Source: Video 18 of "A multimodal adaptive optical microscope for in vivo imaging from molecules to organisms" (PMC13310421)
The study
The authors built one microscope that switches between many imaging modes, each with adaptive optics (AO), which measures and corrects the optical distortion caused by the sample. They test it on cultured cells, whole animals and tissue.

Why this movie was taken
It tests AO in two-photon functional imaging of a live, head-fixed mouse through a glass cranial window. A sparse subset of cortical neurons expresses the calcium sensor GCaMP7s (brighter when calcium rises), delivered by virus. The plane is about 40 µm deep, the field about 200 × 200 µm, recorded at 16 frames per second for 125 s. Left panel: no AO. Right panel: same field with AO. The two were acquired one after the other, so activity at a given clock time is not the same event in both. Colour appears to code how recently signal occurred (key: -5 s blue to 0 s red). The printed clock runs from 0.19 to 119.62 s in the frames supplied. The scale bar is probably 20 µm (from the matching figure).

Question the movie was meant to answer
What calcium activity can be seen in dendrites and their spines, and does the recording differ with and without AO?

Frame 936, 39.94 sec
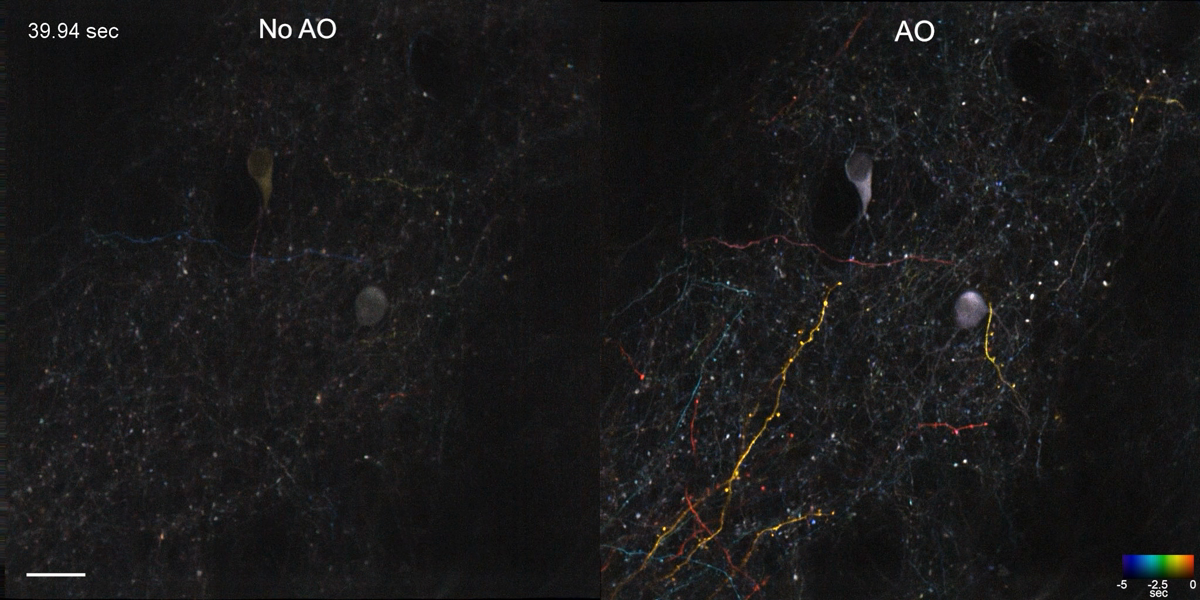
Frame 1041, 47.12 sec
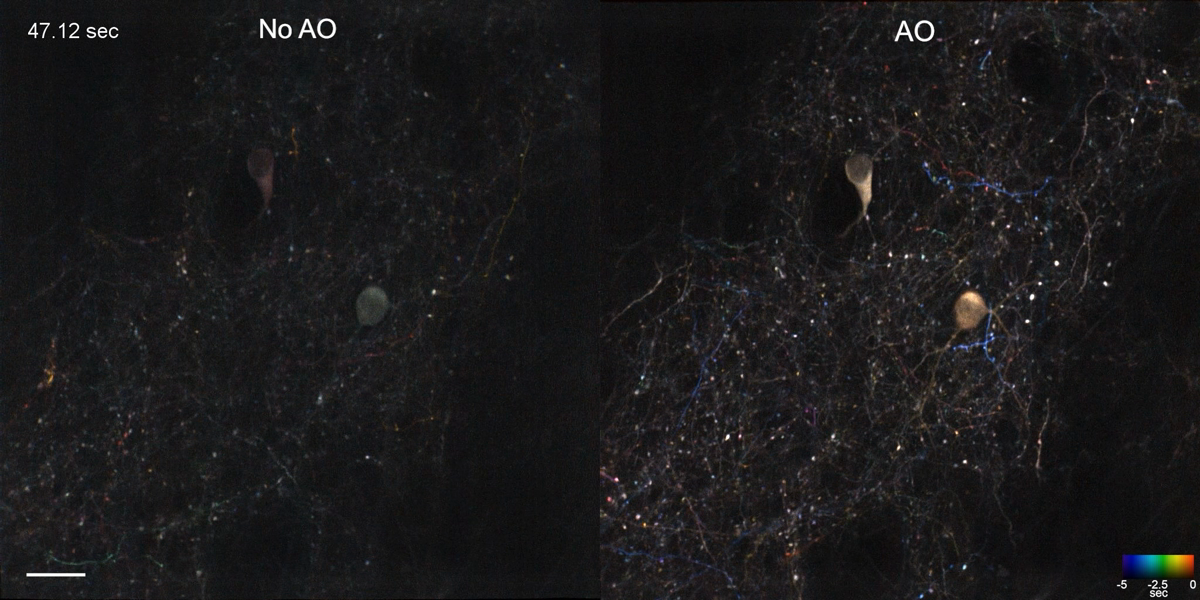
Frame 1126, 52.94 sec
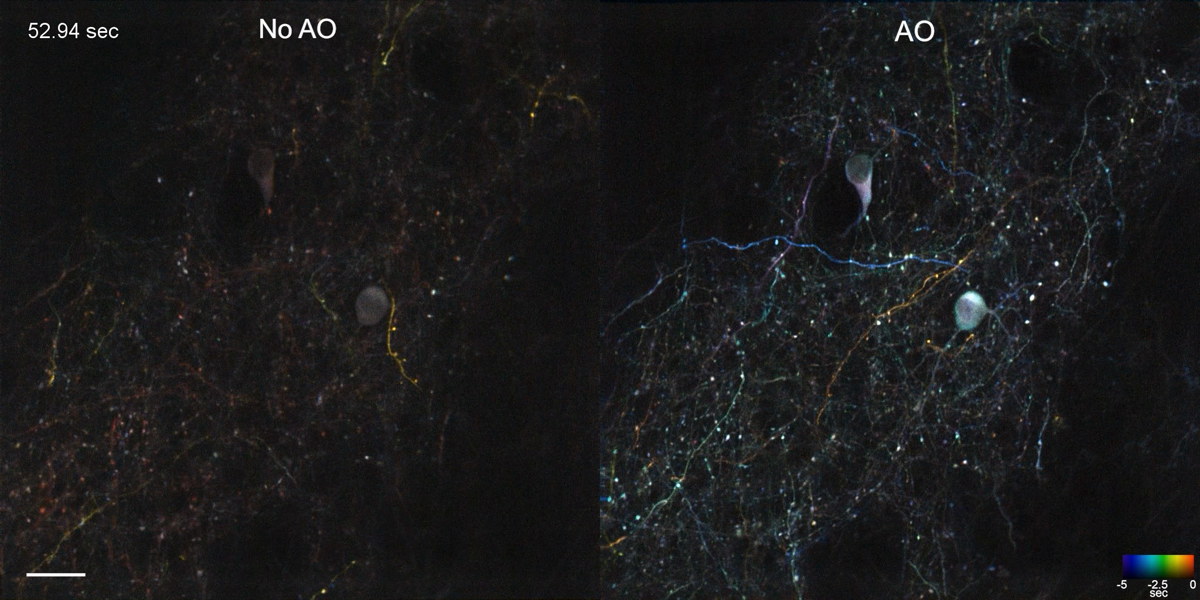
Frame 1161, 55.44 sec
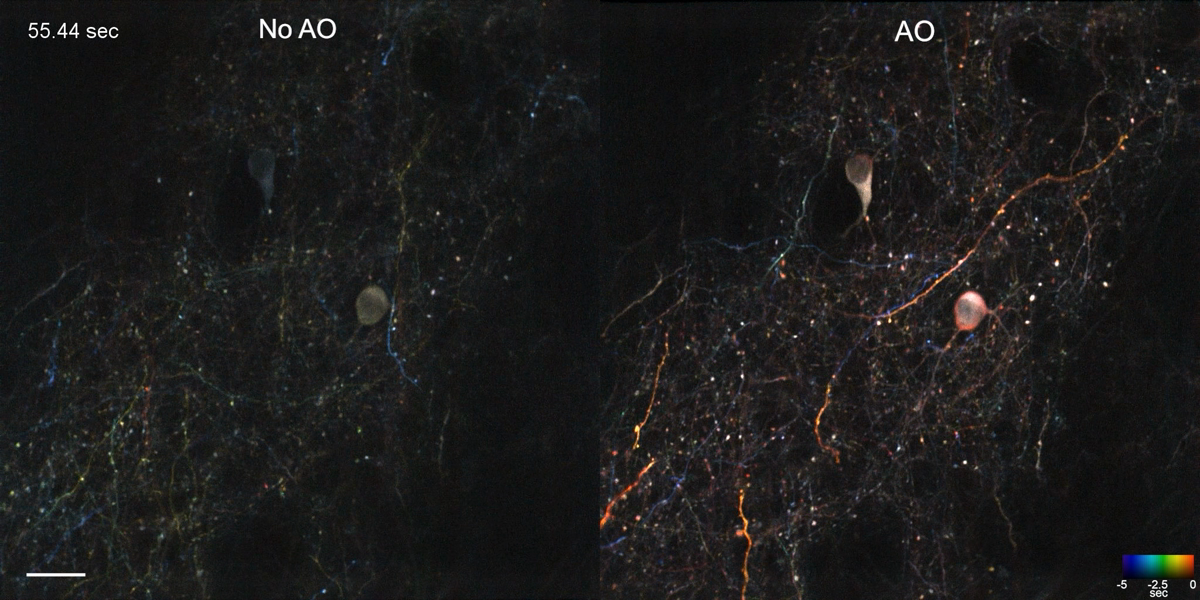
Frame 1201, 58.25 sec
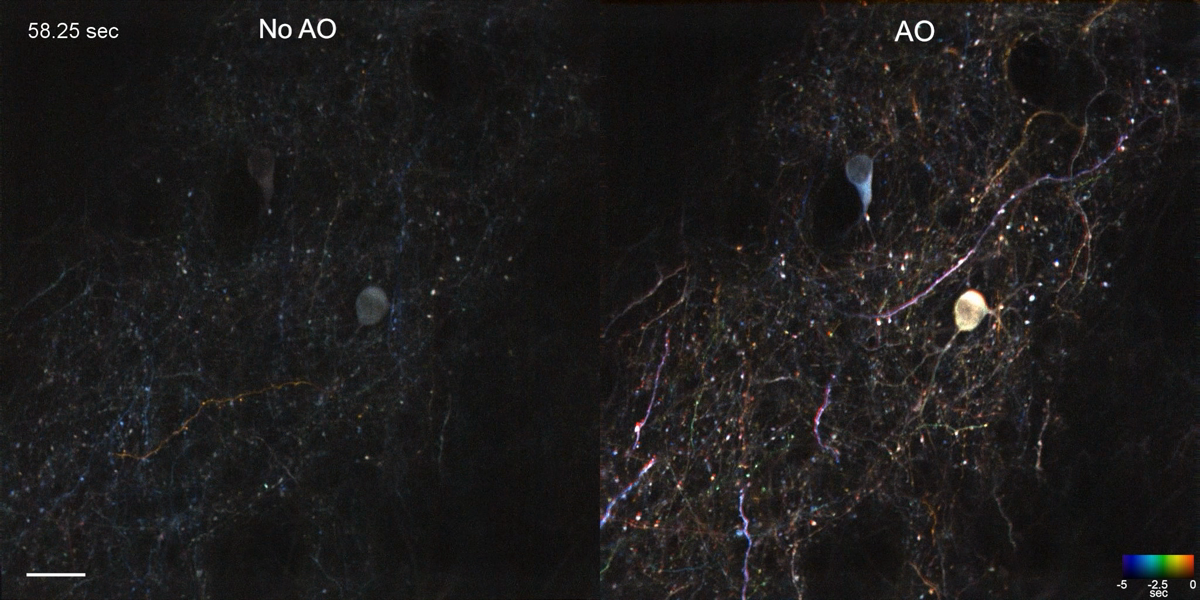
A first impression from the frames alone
A third recurrent pair of distant segments, separate from the two suspected tufts. Seen: the two segments carry matching time stamps in several separate frames. Both are recent at 39.94 s, age alike at 41.00 s, are mid-aged at 58.25 s, are renewed at 61.56 s, share tints at 62.44-64.94 s, are recent again at 79.94 s and age alike by 82.12 s. Their neighbours carry other stamps: tuft A is pale or old while this pair is new near 80 s, and the bright branch is on a different schedule near 40 s. The notes say the beaded segment is driven independently and record one shared event near 80 s, but do not identify a lasting pair. Inference: a third deep neuron probably sends tuft branches through this plane, or one axon crosses it twice. If so, many of the apparently unrelated fragments may reduce to a few cells.

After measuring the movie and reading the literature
Two far-apart dendrite pieces probably share one arbor
Two short pieces of nerve-cell branch about 87 µm apart lit up together in nine shared events across two recordings of one mouse, and fainter branches that light with them converge on one place, so they are probably parts of one branching cell, although no one has traced it.

First, the limit: no z-stack or cell fill exists in these files, so that the two pieces are one cell is inferred, not seen.

What is seen holds up. P1 is a 23-µm beaded piece below the round soma; P2 is a near-vertical piece 87 µm to its left. I inverted the 5-second colour window, using the movie's own colour bar, to recover approximate activity. In AO, P2 matches 4 of 5 P1 events, and the fifth (62.4 s) is weak in P2. In the separately acquired No-AO recording it matches 4 of 4. In neither did any of 5000 random shifts reach the observed count.

Not everything agrees. From P2's side only 4 of 8 AO events and 4 of 5 No-AO events are shared. I imaged four of the five unmatched ones, and each shows another neurite crossing the P2 box; the AO 81.6-s event I did not image. P1's extra peaks are half a segment, one bead, or not visible as a segment, with No AO 23.8 s not imaged. Correlation ranges from 0.30 to 0.84 with the choice of ROI, and 2-3 % of other distant patch pairs are as strong, so correlation alone does not identify a cell.

The better evidence is spatial. Pixels that follow P1 form converging branches: a faint 100-µm path from P1, P2 itself, and a third branch. I had drawn the path by eye, so I tested it with P2 as seed against 2000 moved and rotated copies: none had as strong a weakest eighth in either recording. The two recordings' maps correlate only at 0.29, but 1 of 300 other seeds did better, and it lies on the third branch. Unseeded clustering groups the pieces in both recordings.

I favour one neuron's dendritic arbor (about 85 %), with separate cells sharing input the main rival (about 10 %). So 'pair of distant segments' is too narrow. Neither visible soma takes part. Whether the cell is deep, or this is a tuft, is undecided, as is what drives the events. The reader's idea that many fragments reduce to a few cells was not counted here.

The paper reports event counts and does not group segments; Fig. 6d shows both pieces in similar tints without comment; Supp. Fig. 24c adds nothing on this. The nearest work, PMC6974354, already shows that branches of one neuron fire together in a single plane. What remains new is one more example, in one mouse, recurring in two recordings.

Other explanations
1. Two or more separate cells with shared input (about 10 %). For: some events, such as 39.6 and 56 s, coincide with other dendrites, other far pairs correlate as strongly, and joining is untraced. Against: field mean removed, the named neighbouring dendrites and somata are near 0 against P1, same set again in a second recording, linking path beats controls.
2. One axon crossing twice (about 4 %). For: P1 is beaded and thin. Against: beads sit beside the shaft, and at least three branches converge.
3. Display artefact of the rolling colour window or repeated frames (under 1 %). Against: segments carry different times, no kept frame is duplicated (minimum difference 1.26), chroma null far below observed.
4. Shared motion or focus shift (about 1 %). For: a motion-like texture near 59-60 s in AO and shifts up to 2 px. Against: AO correlation survives without 54-66 s (0.50-0.68); No-AO events show clean thin branches.
5. Independent firing of the two pieces, the reader's refuting test: no strong whole-segment event of one piece alone was found among the unmatched peaks that I imaged; AO 81.6 s and No AO 23.8 s were not imaged. The lower-stretch events at 74-79 s (No AO) follow another arbor's path ending there, at least at 74 s.

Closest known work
Nearest: PMC6974354 (opened): awake V1 layer 5 neurons, single-plane imaging; branches of one neuron correlate at r = 0.92, another neuron's branch at 0.13; under 3 % of transients branch-specific. Same: separate in-plane branches of one cell fire together. Differs: cells were reconstructed, layer known, animals awake.
PMC6821494 (opened): most dendritic transients coincide with global events, with some branch- and spine-restricted activity; soma and dendrite imaged in 3D.
PMC12121936 (opened): says one structure can appear as disconnected, distant ROIs and groups them by correlation, on hippocampal axons.
Left as new: only this particular arbor in this field, and its recurrence in the AO and No-AO recordings. No new principle.

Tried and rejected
Small-patch ROIs gave only 0.30 in No AO; reported, and probably due to the panel offset. All-pairs ranking as proof of uniqueness: failed, 2-3 % of far pairs are as strong, and clusters of other far patches reach 0.8-0.9. Calling the AO and No-AO maps 'nearly the same': withdrawn, since r = 0.29. Conduction delay: not measurable at 0.28 s. Linking either visible soma: no correlation. Absolute amplitudes: not used, because of gamma adjustment and assumed linear colour mixing. Only every fourth file frame was available.

